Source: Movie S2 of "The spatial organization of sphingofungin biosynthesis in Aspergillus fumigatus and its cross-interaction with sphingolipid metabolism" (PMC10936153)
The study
Sphingofungins are fungal toxins that inhibit serine palmitoyl transferase (SPT), the first enzyme of sphingolipid synthesis. The authors tag proteins encoded by the sphingofungin gene cluster with GFP and use confocal microscopy to ask where in the cell each one resides.

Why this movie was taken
The cluster encodes SphD, a Major Facilitator Superfamily (MFS) transporter. A strain co-expressing SphD-GFP (green) and LcbA-DsRed (magenta; pale pink in the printed key) was filmed by spinning-disc confocal time-lapse. LcbA is an SPT subunit used as marker for the endoplasmic reticulum (ER) and ER-derived vesicles; pixels with both signals look pale or white. Single panel, a hypha; printed arrows in the opening frame read "Vesicles" and "Plasma membrane". Scale bar 10 µm. Cultures were imaged at room temperature; time-lapse sessions lasted two to three hours, but this movie's frame interval and duration are not given and no clock is visible in the frames supplied. Many file frames are repeats.

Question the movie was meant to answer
Where is SphD in the living hypha relative to LcbA, and does the distribution or position of either signal change over time?

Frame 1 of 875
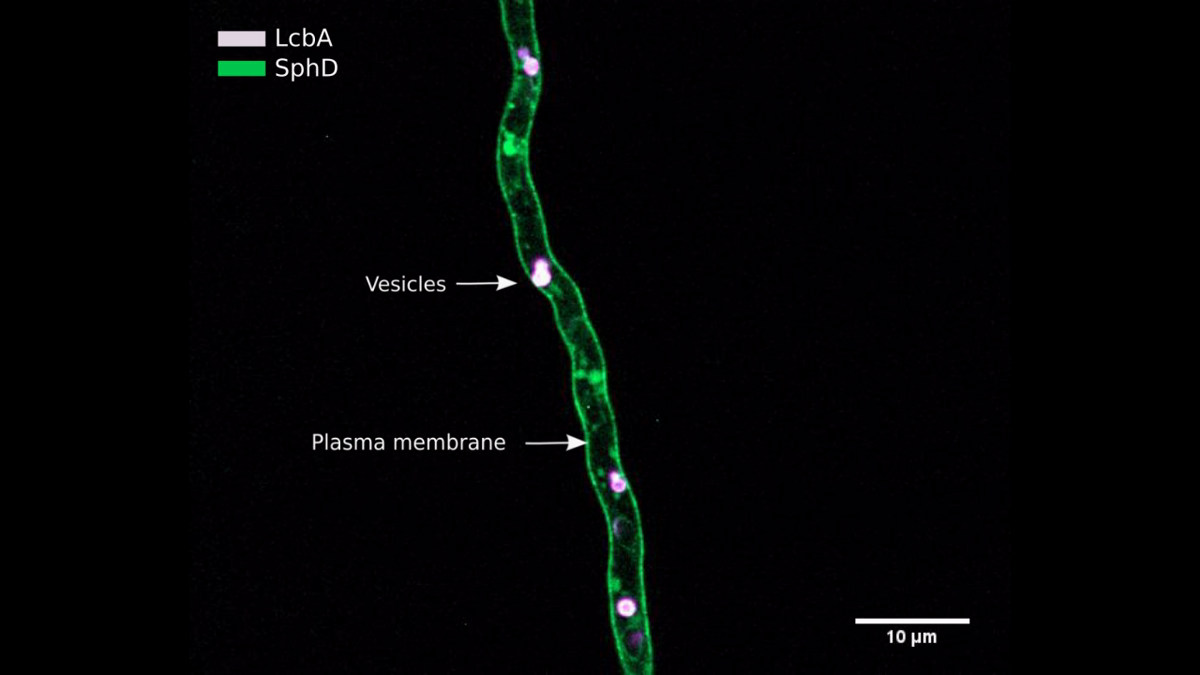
This hypha of *A. fumigatus* is a walled tube about 3 µm wide, crossing the field with no tip in view, so its growth direction is unknown. Like other polytopic membrane proteins, an MFS transporter such as SphD is normally inserted at the ER and carried by vesicles to its target membrane; at the cell surface it could export sphingofungin, which would help protect the fungus's own SPT. SPT normally works in the ER, making the long-chain bases from which sphingolipids are built. The movie asks whether SphD shares compartments with the SPT subunit LcbA, and whether either moves.

At this moment SphD lines both flanks of the hypha almost continuously, so much of it has already reached the plasma membrane, where LcbA is not detectable. LcbA is concentrated in a few round bodies 1–2 µm across, some ring-like, and their pale cores and rims indicate that SphD is there too, though saturation could exaggerate the overlap. These bodies are far larger than single transport vesicles, so they are probably clusters or larger ER-derived or vacuole-like compartments. Other internal patches carry SphD with little LcbA, perhaps trafficking or endocytic compartments; one pair spanning the tube might mark a septum. A single frame cannot show whether SphD is arriving or being retrieved.

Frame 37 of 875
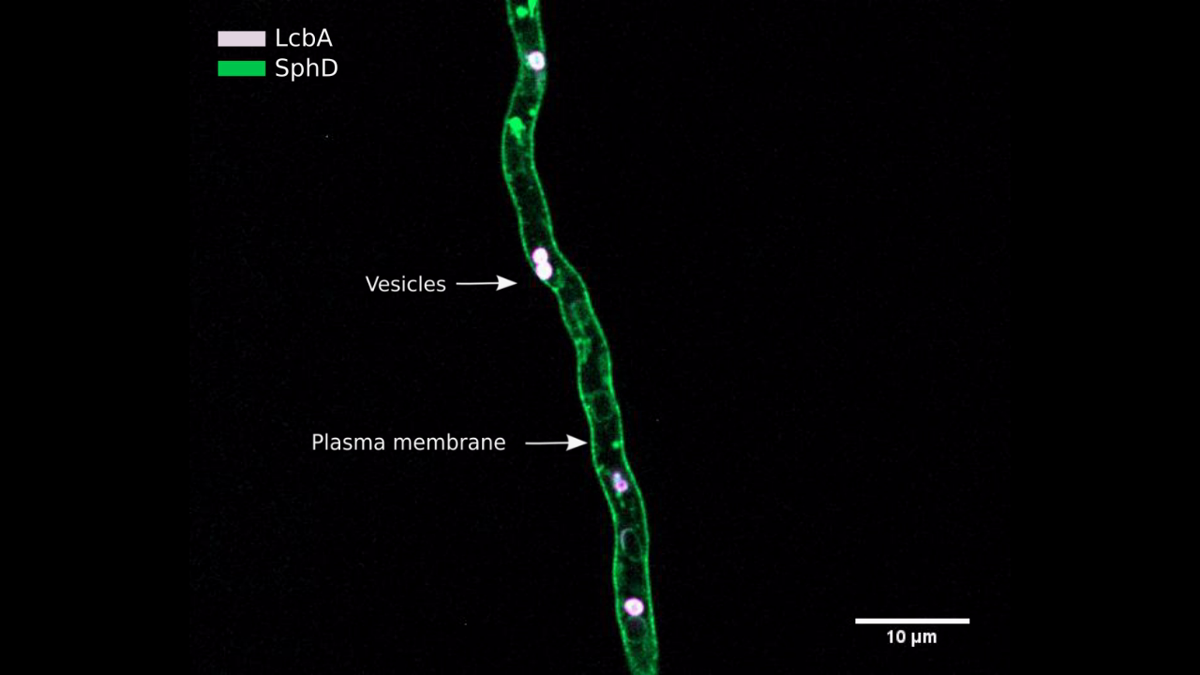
SphD stays along the plasma membrane while its internal pool rearranges, as expected of a stable surface population alongside mobile membrane compartments. Both flanks remain continuously lined with SphD and without detectable LcbA. The SphD patches that bridged the tube loosen early and give way to irregular membranes and faint rounded outlines, so my septum suggestion is unlikely. The SphD-rich cluster nearer the upper end persists but changes shape as small SphD puncta appear and disappear around it, and new SphD-rich patches are visible beyond the uppermost LcbA body.

The LcbA bodies are more sedentary: the labelled pair tilts slightly but stays as two touching bodies, with no fusion or long-range transport. Lower down, an oval compartment gains a clearer outline, partly with both signals; it could be a vacuole membrane or nuclear envelope. The hypha itself drifts slightly, and focus could explain some brightness changes. Nothing yet shows SphD passing from the LcbA bodies to the surface.

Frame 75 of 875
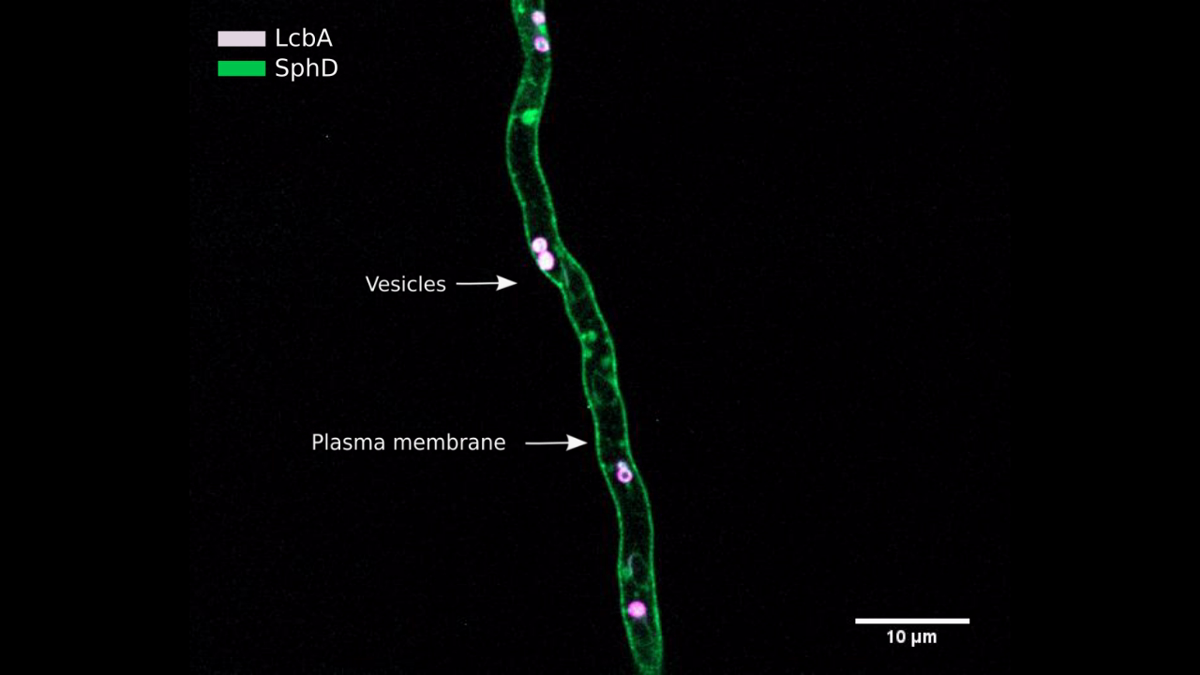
The SphD internal pool keeps remodelling while its plasma-membrane pool holds steady: both flanks stay lined, still without detectable LcbA. The lobed SphD cluster in the upper hypha compacts into one rounder patch, and irregular membranes below the labelled pair give way to changing puncta, consistent with trafficking or endosomal compartments, though none can be followed to the surface.

The LcbA compartments now change more than before. The dimmer partner that touched the uppermost body in the opening frame shows again beside it, then brightens and separates to about 2 µm beyond. A SphD-rich compartment with little LcbA sits against the pair and stays between the two as they part, so it may link them or simply share the narrow lumen. The labelled pair shifts only about 1 µm and remains two bodies, and the small cluster farther down resolves into a ring, suggesting a lumen.

The oval compartment with an LcbA-bearing arc travels about 2–2.5 µm toward the lowest body. That body unevenly loses SphD signal relative to LcbA; SphD could be leaving, but focus, bleaching or GFP quenching in an acidic lumen would look similar.

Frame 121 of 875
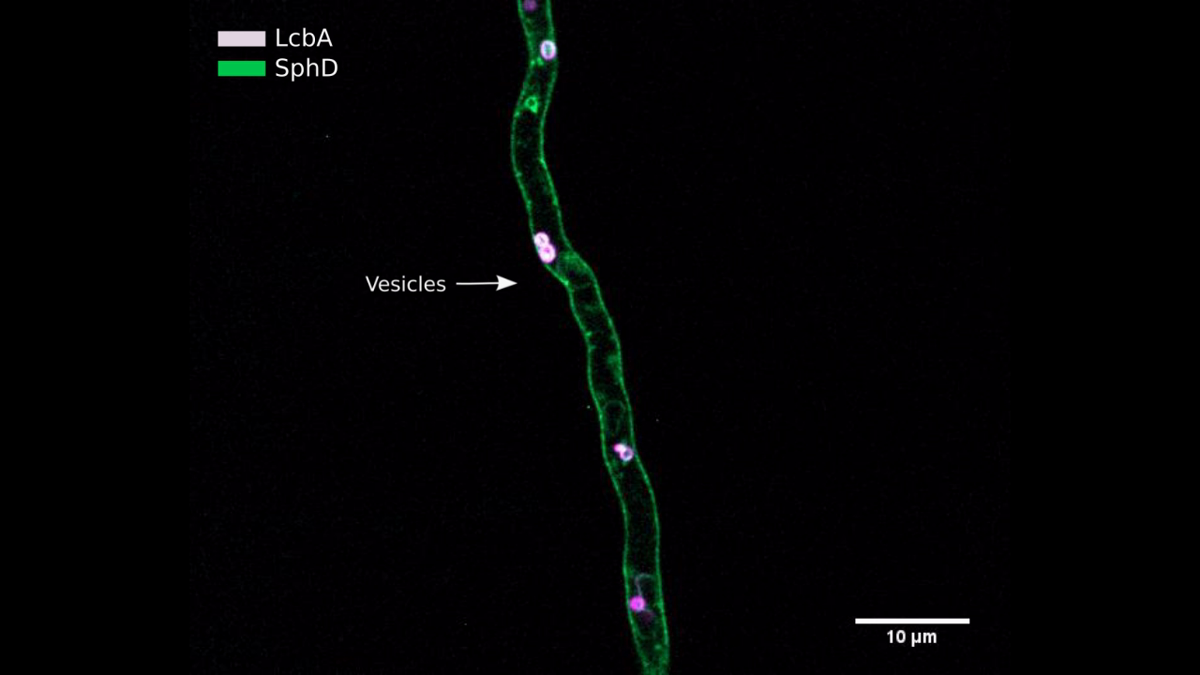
The LcbA compartments now make short movements and touch, then part again, but most travel little along the hypha. The two uppermost bodies close a gap of about 2 µm and make contact; then the farther one retreats 3–4 µm toward the upper end and dims, while the nearer stays as an oval ring. Both remain visible, so this contact ends without fusion. As they part, a thin SphD-rich tubule about 3 µm long appears alongside and soon breaks into puncta, as a tubular endosome might.

In the lower cluster, a small LcbA body stays attached to a ring while swinging around it, suggesting tethering. The labelled pair remains two bodies, now with darker centres, supporting membrane-bound compartments with lumens.

SphD still lines both flanks without detectable LcbA. Its compact patch in the upper hypha breaks into puncta, then becomes a small ring with little LcbA. Below the labelled pair, SphD puncta become sparser while rounded outlines, probably vacuoles or nuclear envelopes, become clearer. The oval compartment moves about 2 µm farther and comes to rest beside the lowest body, which keeps losing SphD relative to LcbA. No delivery to the surface can be followed.

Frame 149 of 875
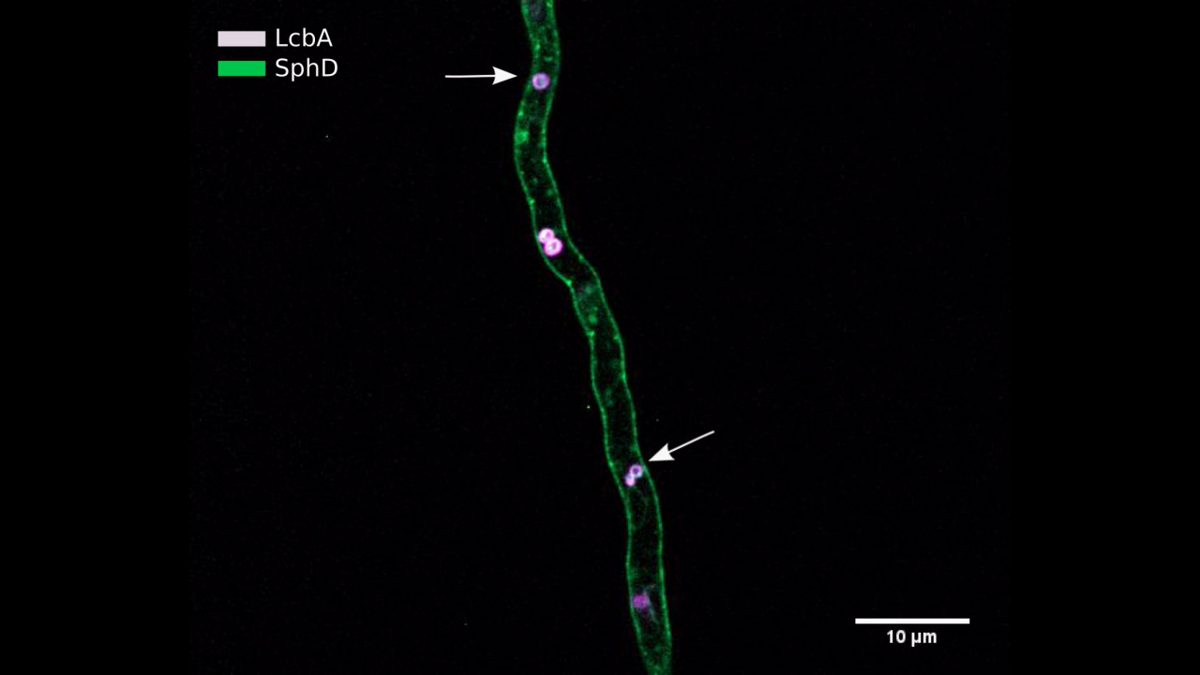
LcbA compartments now move along the hypha in short steps separated by pauses, so my earlier description of them as nearly sedentary was too broad. The uppermost body holds still, jumps about 2 µm, then creeps to a total near 3 µm, rounding from an oval into a single ring with less SphD signal. The neighbouring SphD-rich ring moves a similar distance in the same direction and loosens into a patch. Later the tethered lower pair shifts about 1.5–2 µm the same way as its small partner swings around the ring.

The labelled pair barely moves between them, which argues against simple drift or uniform cytoplasmic flow. Motor-driven transport on microtubules, or dragging by local flow with some bodies anchored, is probable; this movie cannot distinguish them.

SphD remains along both flanks without detectable LcbA, and no moving compartment visibly merges with the plasma membrane. The lowest body's LcbA dims, possibly from focus or bleaching.

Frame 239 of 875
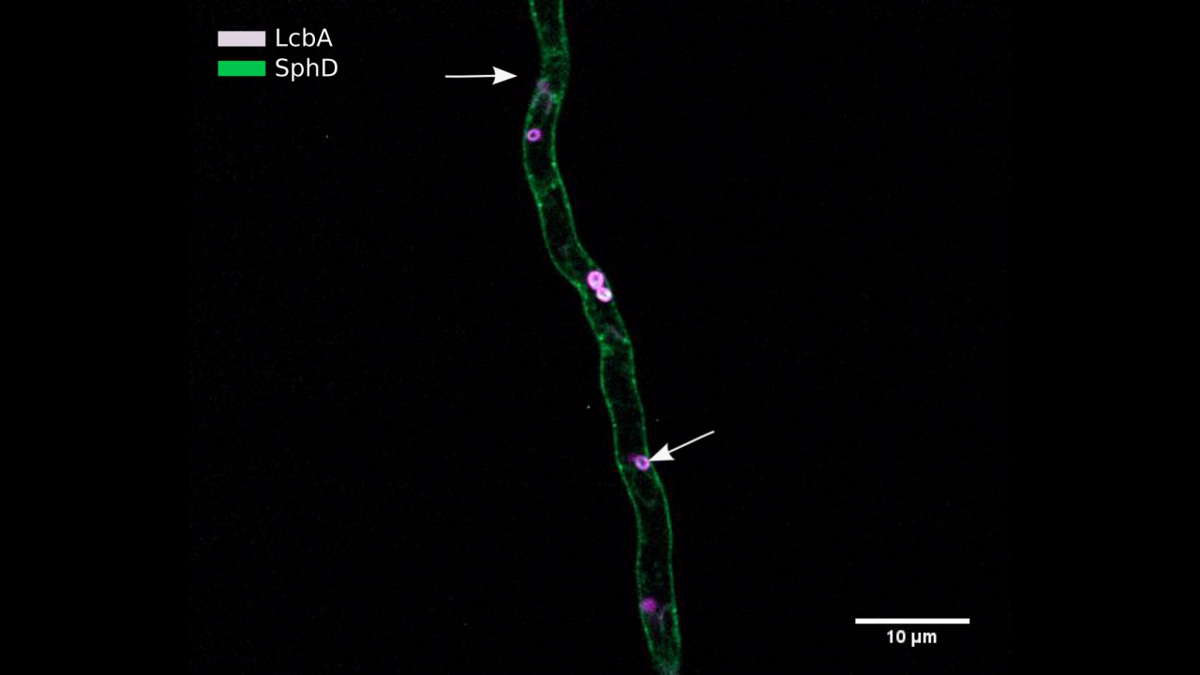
The larger compartments in the upper hypha now travel together. The labelled pair, which had barely moved, goes about 4–5 µm through the bend toward the lower end, and the uppermost body covers about 5 µm, assuming it is the same body after dimming, probably out of focus. A larger, fainter ring carrying both signals enters from the upper end and apparently follows it, ending just behind. The SphD-rich ring shifts along too, then spreads into a weak network. This motion stops before the interval ends.

Meanwhile the tethered lower cluster edges back less than 1 µm and the lowest body stays put. Parallel motion of differently labelled compartments favours a shared local push, such as cytoplasmic flow or swelling vacuoles, although coordinated motors remain possible. Faint LcbA on the large ring and on curved membranes behind the pair makes perinuclear ER, perhaps moving with nuclei, at least as likely as vacuoles.

The pair tumbles as it enters the bend, parts briefly across a narrow dark gap, then touches again, so contact can be lost and regained without fusion. SphD still lines both flanks without detectable LcbA, while its internal puncta thin out; no delivery to the surface is visible.

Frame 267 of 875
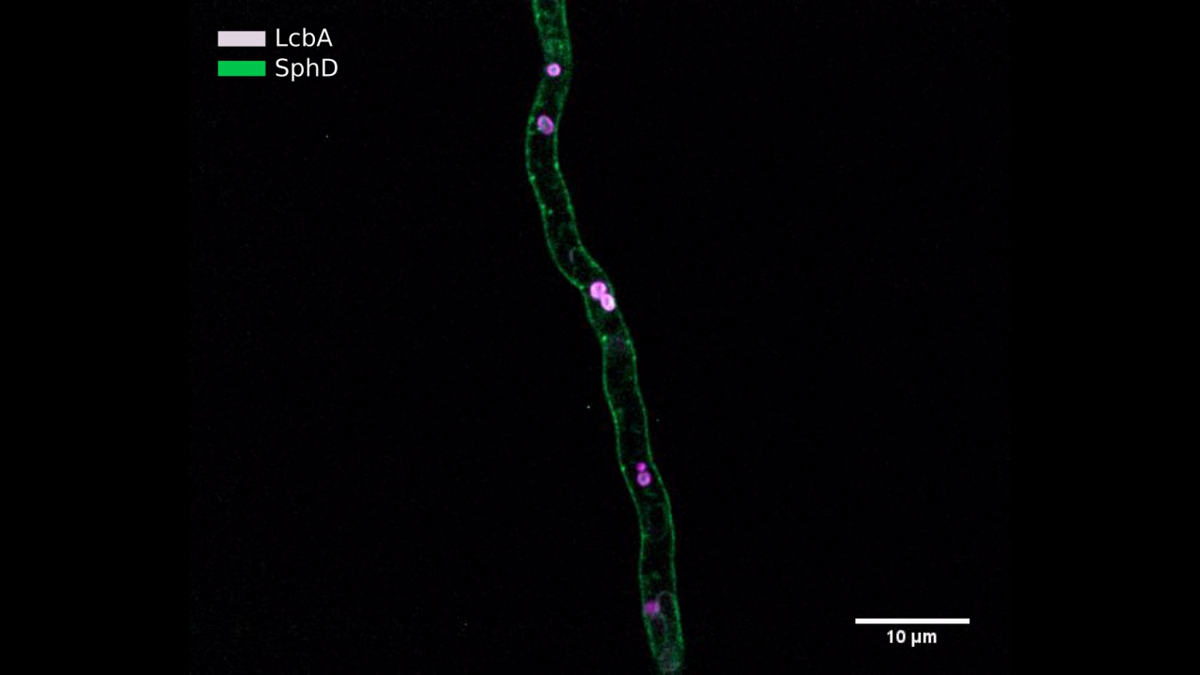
The collective movement has largely stopped, leaving the LcbA compartments to shift locally. The labelled pair creeps less than 1 µm farther and rotates slightly, still touching and unfused. The body above it wavers back and forth by about 1 µm, losing and regaining its ring shape with SphD inside, probably by tumbling through the focal plane rather than by losing and remaking its membrane. Near the upper arrow, the faint patch gives way to a compact LcbA ring with SphD. It could have moved into focus or arrived from beyond, so this is not evidence of new assembly.

In the lower cluster, the small partner brightens as it swings around the ring, then both move about 1 µm down the tube, supporting a persistent tether. Farther down, curved membranes beside the lowest body carry faint LcbA as well as SphD, so perinuclear ER is at least as likely as vacuoles.

SphD still lines both flanks without detectable LcbA. Several brighter spots there hold position while internal bodies move, suggesting relatively stable membrane domains rather than passing vesicles.

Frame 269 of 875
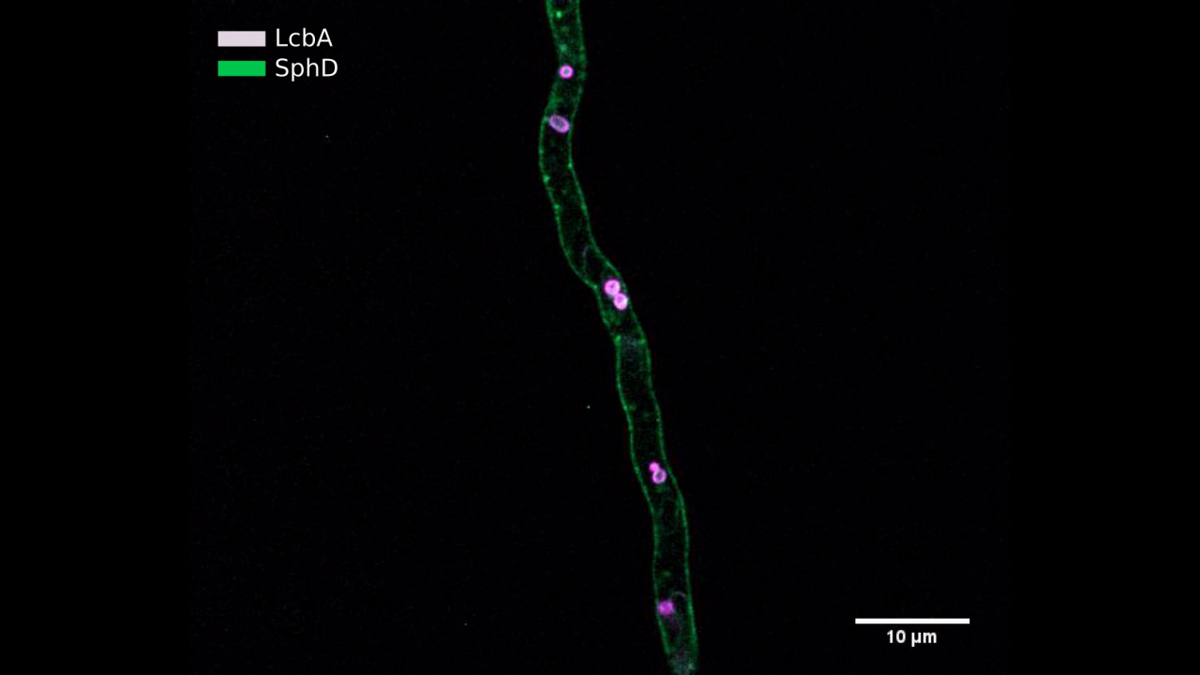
The hypha shifts sideways as a unit by about 1.2 µm in one abrupt step, carrying its wall, plasma-membrane SphD and LcbA bodies together. Such a uniform shift says nothing about intracellular transport. It could be a stage or sample jump, or a physical displacement of the hypha.

Relative to the cell surface, the compartments hardly move. The labelled pair and uppermost ring keep their places, and the lower pair remains tethered while its small partner tilts slightly. The second body from the top changes more, becoming a clearer tilted oval ring, probably because it rotated or its midplane came into focus.

LcbA outlines these bodies, while weaker SphD signal lies toward their centres. This could reflect SphD within the compartments, but out-of-focus membrane above and below could look the same. SphD still lines both flanks without detectable LcbA, and several brighter surface spots travel with the hypha, supporting their attachment to the cell cortex.

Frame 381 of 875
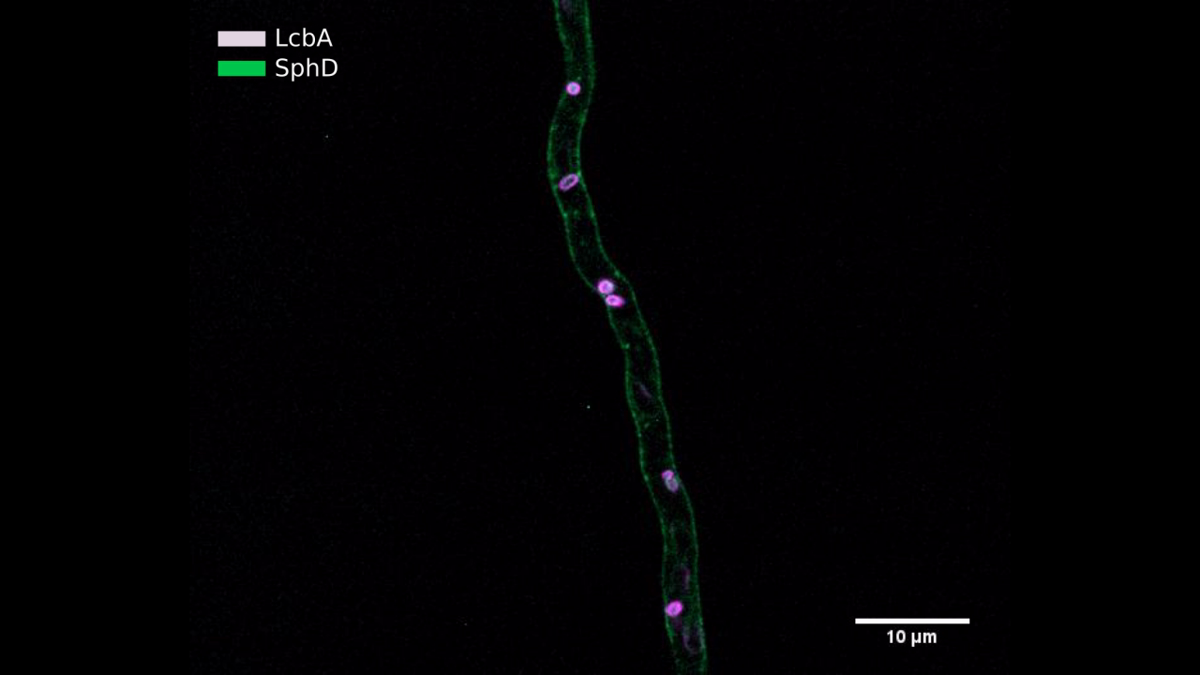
The LcbA compartments move less in unison now. Midway, the two upper bodies abruptly recoil together by 1–2 µm toward the upper end. Just beforehand, a SphD-rich patch and a thin, faintly LcbA-bearing membrane surge the same way from above the labelled pair, so a local push of cytoplasm toward the upper end is a likely cause. The tethered lower cluster makes only a brief upward excursion afterwards and ends slightly farther down.

The second body then runs nearly 5 µm down the tube while its neighbours advance less than 1 µm. A single uniform push cannot explain this; motor transport, or local flow past restrained bodies, is more likely. That body also changes from oval ring to diffuse disc and back, probably by tumbling or shifting through focus.

The labelled pair crosses toward the opposite flank and tilts, still touching and unfused. The lowest body brightens and regains a darker centre, so its earlier dimming was more likely focus than bleaching. Thin curved membranes with faint LcbA appear below the pair and around the lowest body, perhaps perinuclear ER or vacuole-associated membranes.

SphD still lines both flanks without detectable LcbA, though more faintly, possibly through bleaching or focus; no delivery is visible.

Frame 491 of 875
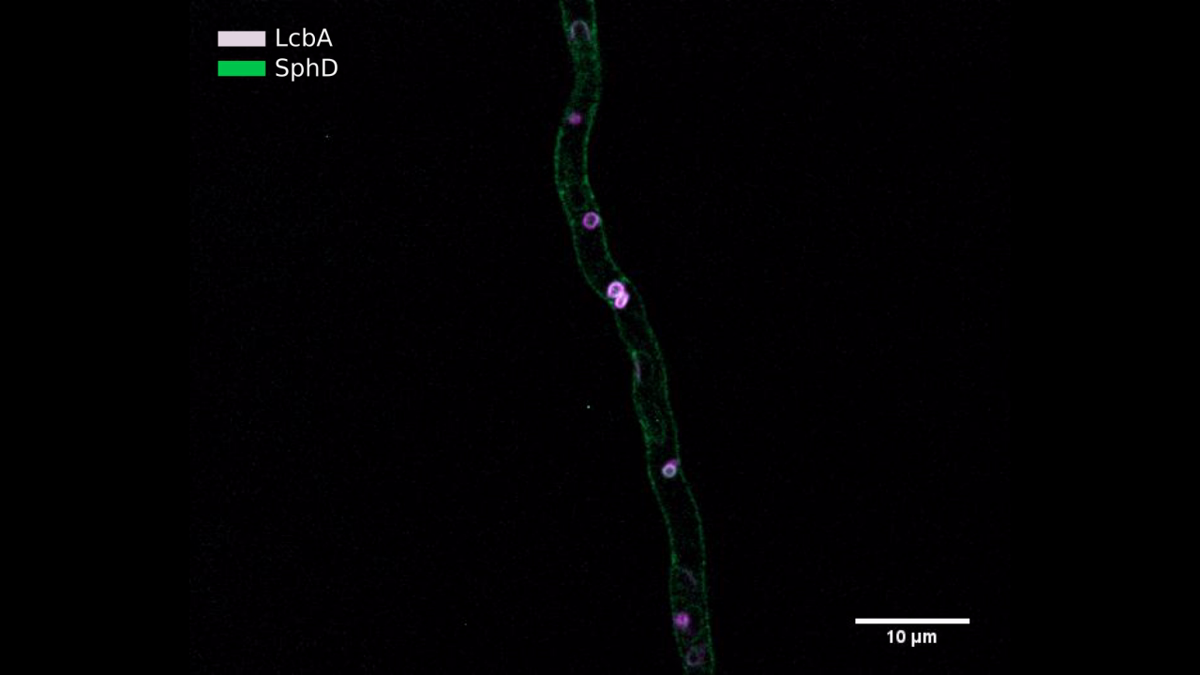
The LcbA bodies above the labelled pair continue toward it, while the pair itself acts as if restrained. The second body covers most of its roughly 3 µm advance early, then slows; the top body advances about 2 µm. The lower cluster instead edges about 1 µm the other way. These opposing movements argue against one flow along the whole tube and favour local flow, anchoring or motor transport.

Both upper bodies blur and dim, then recover, while the pair stays sharp. They probably moved in depth, since bleaching would not reverse. The pair tightens until its rings overlap in projection, but two rims remain, so fusion is not shown. The lower partner still swings around its SphD-rich ring.

Thin, LcbA-bearing membranes curve and shorten near the flank and the lowest body, possibly ER pressed against vacuoles. SphD still lines the surface without detectable LcbA; a brief bright SphD spot near the upper edge is insufficient evidence of delivery.

